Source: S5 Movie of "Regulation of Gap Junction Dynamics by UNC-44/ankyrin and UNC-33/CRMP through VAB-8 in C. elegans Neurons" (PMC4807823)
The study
The authors use the PLM touch neurons of living C. elegans, which have a long axon with gap junctions at two zones, to ask what controls gap junction dynamics. They label the gap junction channel protein UNC-9 (an innexin) with GFP and compare control animals with mutants.

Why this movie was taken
It is one of a set filming GFP::UNC-9 movement around gap junction zone 1 in control and mutant animals. This animal has a loss-of-function mutation in unc-33, the worm's only CRMP (a microtubule-interacting protein); the allele is not stated. GFP::UNC-9 is expressed in PLM. There is a single panel, shown in inverted grey, so dark means more GFP signal. A green arrowhead appears in the first frame; its meaning is not stated, nor is the orientation. One-day-old adults were immobilized in levamisole on agar pads. The methods give 8 frames per second for roughly 30-40 s; this file has 300 frames. No clock or scale bar is visible.

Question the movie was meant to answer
Do GFP::UNC-9 particles move along the axon in this mutant, and in which directions relative to the gap junctions?

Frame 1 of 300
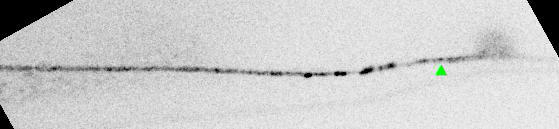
PLM is a touch receptor neuron whose long axon runs along the worm's body and couples electrically to partner neurons at two gap junction zones. UNC-9 is an innexin: its subunits assemble into channels, and where they dock with channels in a neighbouring membrane, they cluster into plaques that pass current directly between cells. In PLM, UNC-9 is known to travel both ways along the axon on vesicles (PMC13741927), so plaques probably depend on continual supply and removal. UNC-33/CRMP helps organise neuronal microtubules, and this animal lacks its normal function; the experiment asks whether UNC-9 carriers still move, and in which directions relative to the junctions.

GFP::UNC-9 is now spread unevenly along the axon. Several dense clusters occupy one stretch and are probably gap junction plaques of zone 1, although no partner membrane is labelled to prove it. On one side the signal thins, then continues past the arrowhead to a diffuse, out-of-focus bulge that is probably PLM's own cell body: in the control animal the same clusters lie just in front of the cell body, and adult PLM junctions persist near the cell body (PMC13741927). The fairly continuous, granular stretch on the other side is then probably the axon leading away from the cell body; its small puncta could be transport carriers, stationary deposits or membrane patches. A single frame cannot reveal movement, so whether transport persists remains open.

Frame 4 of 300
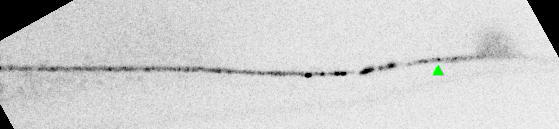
A small GFP::UNC-9 punctum on the thinner stretch of axon appears to be moving toward the dense clusters. The arrowhead shifts in small, same-direction steps and stays beside this dark spot, so it is best read as following a candidate carrier. The large clusters hold their positions, which argues against the whole axon sliding and fits plaques anchored in the membrane.

At about 8 frames per second, this covers only some 0.4 s. A short, one-way run is what a motor-driven vesicle would produce, so some transport probably persists without normal UNC-33, but the displacement is small and diffusion is not yet excluded. If the diffuse bulge is the cell body, this carrier is heading outward along the axon; in wild-type PLM, where axonal microtubules are mostly plus-end-out (PMC13108882), that would be kinesin's direction. Microtubule polarity in this mutant axon is not shown, so the motor stays a guess.

On the other side of the clusters, the granular UNC-9 signal only flickers, with no traceable particle, and the clusters show no clear gain or loss.

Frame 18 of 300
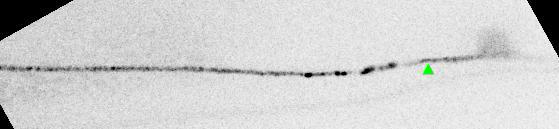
The tracked GFP::UNC-9 carrier probably continues toward the gap junction clusters, still without reaching them. Over about 1.8 s the arrowhead advances only in that direction. It creeps or stalls at first, then covers more than half of its distance in the last 0.6 s or so. A slow phase followed by a faster one is common for vesicles hauled by motors along microtubules, where a motor may detach, meet an obstacle or change tracks, but the punctum itself is less distinct now and blends into the surrounding axonal signal. The path therefore rests partly on the authors' arrowhead. The persistent direction makes simple diffusion less likely, without excluding it.

The clusters keep their positions and spacing, so the UNC-9 in them remains anchored, with no visible delivery or release. Beyond them, puncta in the granular axon change brightness and position from moment to moment; some may be mobile carriers, but none can be followed with confidence.

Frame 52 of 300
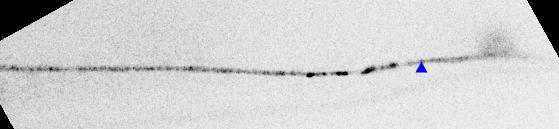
Two separate GFP::UNC-9 carriers now move along the thinner axon toward the gap junction clusters, so directed transport happens repeatedly without normal UNC-33. The first loses its marker after about 1.9 s, but its punctum carries on and closes most of the remaining distance to the nearest cluster. About a second after the marker's loss, a second punctum is marked farther back, and it advances in the same direction while the first is still visible ahead of it. That rules out one carrier slipping back and setting off again. The whole animal shifts slightly the opposite way, so drift cannot explain either run.

Repeated one-way runs fit motors working on a shared microtubule track, and both lead away from the probable cell body. The first carrier is lost just short of the clusters, and no delivery is visible. The clusters persist without clear gain.

In the granular axon beyond them, most UNC-9 flickers in place, but a faint punctum close to the clusters may also be moving toward them; it is too weak to be sure.

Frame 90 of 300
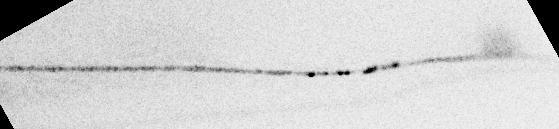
The second UNC-9 carrier advances a little farther toward the clusters and is then lost; for the rest of this nearly 5 s, UNC-9 movement is faint and brief. Its marker lasts only about 0.6 s more, and its arrival at the clusters was not seen.

On the granular side, a weak punctum closes on the nearest cluster and sits against its edge about 2 s into the interval, then merges with its surroundings. Farther out on the same side, another faint punctum appears to run toward the clusters for about 2 s before blending into its neighbours. Both are near the limit of detection, so they are possible rather than established carriers, but they suggest that traffic toward the clusters may also come from this flank.

The clusters keep their order and spacing while the animal drifts very slightly as a unit, as expected of channels held in plaques. The central clusters dim for about half a second and recover at the same sites, most likely a small focus shift rather than loss of channels. Most UNC-9 signal is stationary over seconds, and without a control this cannot be blamed on losing UNC-33.

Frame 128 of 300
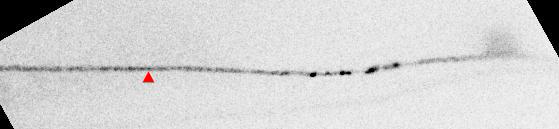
A new UNC-9 carrier is marked in the granular axon, on the opposite side of the clusters from the two earlier runs, so mobile UNC-9 is probably not confined to one flank of the junction zone. The marker appears only in the last 0.4 s of this roughly 4.8 s interval, but in that time it and the spot beside it already step toward the clusters. Before that, the many small puncta here changed brightness and spacing without a path that can be followed with confidence, so a moving vesicle could easily be hidden among stationary UNC-9 and noise.

The clusters keep their order and spacing with no clear gain or abrupt loss, which still fits stably held plaques. If the diffuse bulge is the cell body, this carrier is heading back toward it, the direction dynein would take on plus-end-out tracks. Direction alone won't identify the motor, because losing UNC-33 disorganises microtubules: in PVD neurons the dendritic polarity is disrupted, although axonal microtubules are reported to stay plus-end-out, and in touch neurons some microtubule bundles are reduced (PMC7904166).

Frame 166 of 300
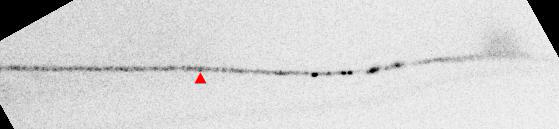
The third UNC-9 carrier is now travelling through the granular axon toward the gap junction clusters, covering nearly a third of the distance to them in about 4.8 s. It advances, halts for about 1.5 s, then moves on at much the same speed as before. A compact punctum above the marker is clearest around the halt and again during the later advance, and the run stands out from the surrounding stationary UNC-9 as a continuous track. The clusters shift only very slightly, so drift cannot account for the run.

Because the earlier runs approached from the other flank, UNC-9 moves both ways along this axon without normal UNC-33, each time toward the junction zone. Opposing motors on uniformly oriented microtubules could do this, as could one motor on mixed-polarity tracks; the movie cannot separate them. The carrier has not reached the clusters, which show no clear gain or abrupt loss.

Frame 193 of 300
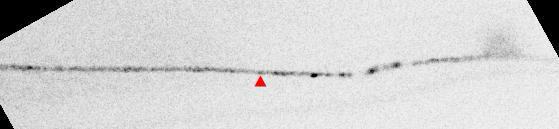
The third UNC-9 carrier keeps travelling toward the gap junction clusters, now without a visible stall. In about 3.4 s it covers just over half of the distance that remained, moving in the same direction almost throughout and slightly faster after the first second. This sustained run fits a motor-driven vesicle better than diffusion, although the punctum is faint against the granular axonal UNC-9. It has still not reached the nearest cluster, so delivery remains unseen. Well behind it, a fainter unmarked punctum probably travels the same way.

On the thin flank, a compact punctum begins to move in the last second away from the clusters, toward the probable cell body. If it continues, it would show that UNC-9 on this flank moves both ways.

The clusters hold their positions and show no abrupt intensity change until the last quarter second, when the central pair and the cluster beyond it fade while the nearest one stays strong. Several separate plaques are unlikely to release their channels together so quickly; a slight tilt or movement of the animal out of focus is more likely. Whether the signal returns will test this.

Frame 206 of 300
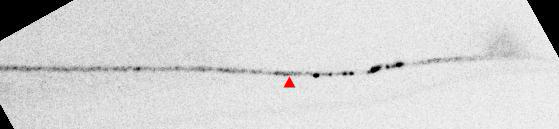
The third UNC-9 carrier keeps closing on the nearest gap junction cluster, halving the remaining gap in about 1.6 s. It moves more slowly for the first 0.8 s, then faster, without visibly reversing, while the clusters drift only slightly. A compact punctum stands out beside the marker during the faster phase, so this part of the path depends less on the marker alone. Sustained one-way travel strengthens the case for a motor on microtubules that still work without normal UNC-33. The carrier has not visibly fused with the cluster. The fainter unmarked punctum behind it also keeps advancing.

On the thin flank, an unmarked punctum moves the other way, out of the junction zone toward the probable cell body, and slows after about a second. UNC-9 on this flank can therefore travel both toward and away from the clusters.

The central pair stays faint for about 1.6 s and regains its signal only at the end. The cluster beyond it recovers within half a second, fades again, then returns at the same site, while the outermost cluster brightens as its neighbours dim. Opposite changes like these mean that the axon tilted through focus, so the plaques most likely persisted, and their brightness cannot measure delivery or loss of UNC-9 here.

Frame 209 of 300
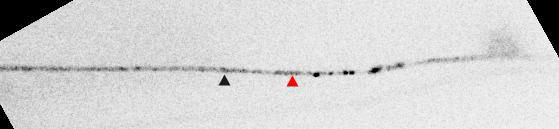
A fourth UNC-9 carrier is now marked in the granular axon, behind the third and on the same side of the gap junction clusters. The marker appears only at the end of this roughly 0.4 s interval, too short to show direction by itself, but the spot lies where the fainter trailing punctum seen earlier had reached. It is therefore probably already moving toward the clusters, which would make inward traffic on this flank repeated. The small dark spot differs little from the neighbouring UNC-9, which changes texture from one moment to the next.

The third carrier probably still advances toward the nearest cluster, closing about an eighth of the gap in small, same-direction steps, although it again blends into a short patch of axonal signal. The clusters keep their places. The one nearest the thin axon dims back toward its level before the tilt, so focus explains it and it gives no evidence that UNC-9 was released.

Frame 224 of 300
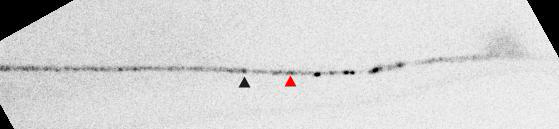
The fourth UNC-9 carrier is moving toward the gap junction clusters, making this the second marked inward run from the granular flank. In about 1.9 s it closes roughly a third of the distance to the third carrier. A compact punctum stands out beside the marker early and at the end; it blurs between, and the marker is briefly missing. The stable clusters rule out whole-animal drift.

The third carrier gets no closer to the nearest cluster: it reaches its nearest point in the first half second, still short of the plaque, then begins to back away slowly. One carrier turning while another advances suggests local control, perhaps competing motors, an obstacle or a change of track near the plaque, rather than a general halt in transport. No delivery is visible.

On the thin flank, the punctum that had left the junction zone pauses and then blends into the axonal signal.

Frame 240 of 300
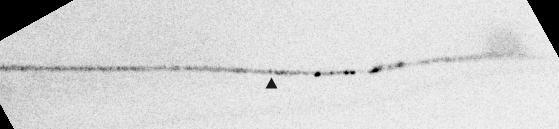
The third UNC-9 carrier has reversed and is moving away from the gap junction clusters. Over the first second its marker backs off, widening the gap to the nearest cluster by nearly a third, then disappears; a dark punctum then stays close to where it was lost, so the carrier has probably halted there. This weakens the idea of tethering near the plaque. Meanwhile the fourth carrier advances at a fairly steady pace, closing over a third of its distance to that cluster in about 2 s, and is nearing the third.

Just behind the fourth's starting point, another compact punctum creeps slowly the other way. Opposite movements in one short stretch of axon rule out drift. Opposing motors taking turns on one vesicle, or a switch between oppositely oriented microtubules, could produce the reversal; either is possible without normal UNC-33. The clusters stay in place, with no visible delivery.

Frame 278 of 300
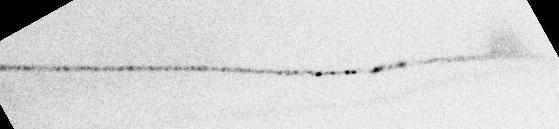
The fourth UNC-9 carrier catches up with the halted third, and one carrier then runs on almost to the nearest gap junction cluster. The fourth's marker continues for about 1.9 s, closing about a quarter of its gap while jumping back and forth where the two meet. For about half a second they overlap as one strong punctum, so their identities cannot be followed through the meeting.

From there two puncta separate. A fainter one advances steadily and covers about three-quarters of the remaining distance in some 3 s, ending right beside the nearest cluster. A compact one stays almost still for about 1.5 s, then breaks up or sets off in the same direction. One carrier moving past another that is parked shows that a pause belongs to the individual carrier, not to a block in that stretch of axon.

The leading carrier is not yet seen to enter the plaque. The clusters hold their places; their slow dimming matches that of the axon and is probably bleaching. Whether such pauses are commoner without UNC-33 needs the control animals.

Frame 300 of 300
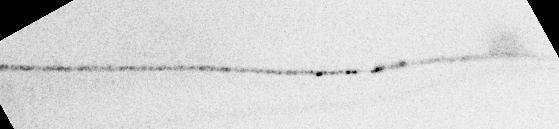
UNC-9 carriers probably reach the nearest gap junction cluster as the movie ends. The leading carrier touches the cluster's edge on the granular side within the first quarter second or so and merges with it. The second, clear as a compact punctum, follows along the same path for about a second, and a punctum then rests against that edge for about another second. UNC-9 signal at this edge rises during these arrivals while the other clusters continue to fade, which fits local accumulation, although a focus change there is not excluded. Whether the carriers fuse and add channels to the plaque cannot be resolved, because its core is too dark to show a gain. A small spot also appears on the cluster's other side near the end; it could be a carrier that passed by.

Most other UNC-9 is stationary, probably membrane patches or parked vesicles, and the clusters keep their places.

Taken together, this animal shows intermittent UNC-9 movement: runs toward the junctions from both flanks, a reversal, at least one run out of the junction zone, and probable arrival at a cluster. Losing normal UNC-33 has not abolished transport. Whether runs are rarer, slower or misdirected requires more control animals, and microtubule polarity and the motors remain unresolved.

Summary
PLM couples to partner neurons through UNC-9 channels, which probably form the dense, anchored clusters seen here, just in front of an out-of-focus bulge that is probably the cell body. UNC-9 also lines the axon as many small, mostly stationary puncta. The clusters keep their order and spacing for about 37 s. They dim slowly along with the axon, probably from bleaching, and their brief fading at about 24-26 s was a focus change.

Against this stable background, UNC-9 carriers move. Two separate ones approach the clusters along the thinner axon (about 0-8 s). A third approaches from the granular axon (about 15-26 s, with a 1.5 s halt), turns short of the nearest cluster, backs away and stops (by about 30 s). A fourth follows it inward (marked about 26-32 s, probably moving from about 20 s) and meets it. Two puncta then leave this meeting point toward the nearest cluster and probably reach its edge at about 35-36 s. Meanwhile an unmarked punctum on the thin flank moves away from the clusters (about 23-26 s). Stop-and-go, directed movement fits motors on microtubules that remain usable without normal UNC-33, but neither motors nor tracks are labelled.

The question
Largely answered for this animal. GFP::UNC-9 particles do move in this unc-33 mutant, toward the gap junctions from both flanks: along the thin axon in frames 1-57, and along the granular axon in frames 125-212 (third carrier) and 209-255 (fourth), with inward runs to the nearest cluster in about 255-289. Movement away from the junctions also occurs: the third carrier's reversal in frames 212-240, and a thin-flank run in about 187-206. Nearly stationary clusters, and carriers moving oppositely at once, rule out drift. If the bulge is the cell body, runs on the thin flank toward the clusters are anterograde and those on the granular flank are retrograde. Fusion with the plaque is not resolved. The single control movie also shows inward runs, one outward run and long pauses on the axon beyond the clusters, so these features alone are not mutant defects; frequency and speed need many animals.

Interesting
1. Near the clusters carriers turn, park and pass one another (frames 206-286), so stopping seems to be decided carrier by carrier. Competing motors, microtubule ends or changed tracks could cause this. Confidence is good for the reversal and the passing, but identities after the meeting are uncertain. Kymographs from many control and mutant animals, with EBP-2 imaging of microtubule polarity, would test it.

2. The granular flank holds more UNC-9 than the thin flank throughout, suggesting unequal supply or retention. The asymmetry is clear, but its cause is unknown and uneven focus may contribute. Z-stacks and photobleaching recovery on each flank would help.

3. UNC-9 signal rises at the granular-side edge of the nearest cluster when carriers arrive, while the other clusters keep fading. This may be delivery, parking beside the plaque, or focus; confidence is low to moderate because the cluster's core is saturated. Photoconverting the axonal UNC-9 and watching for its entry into single plaques would measure it.

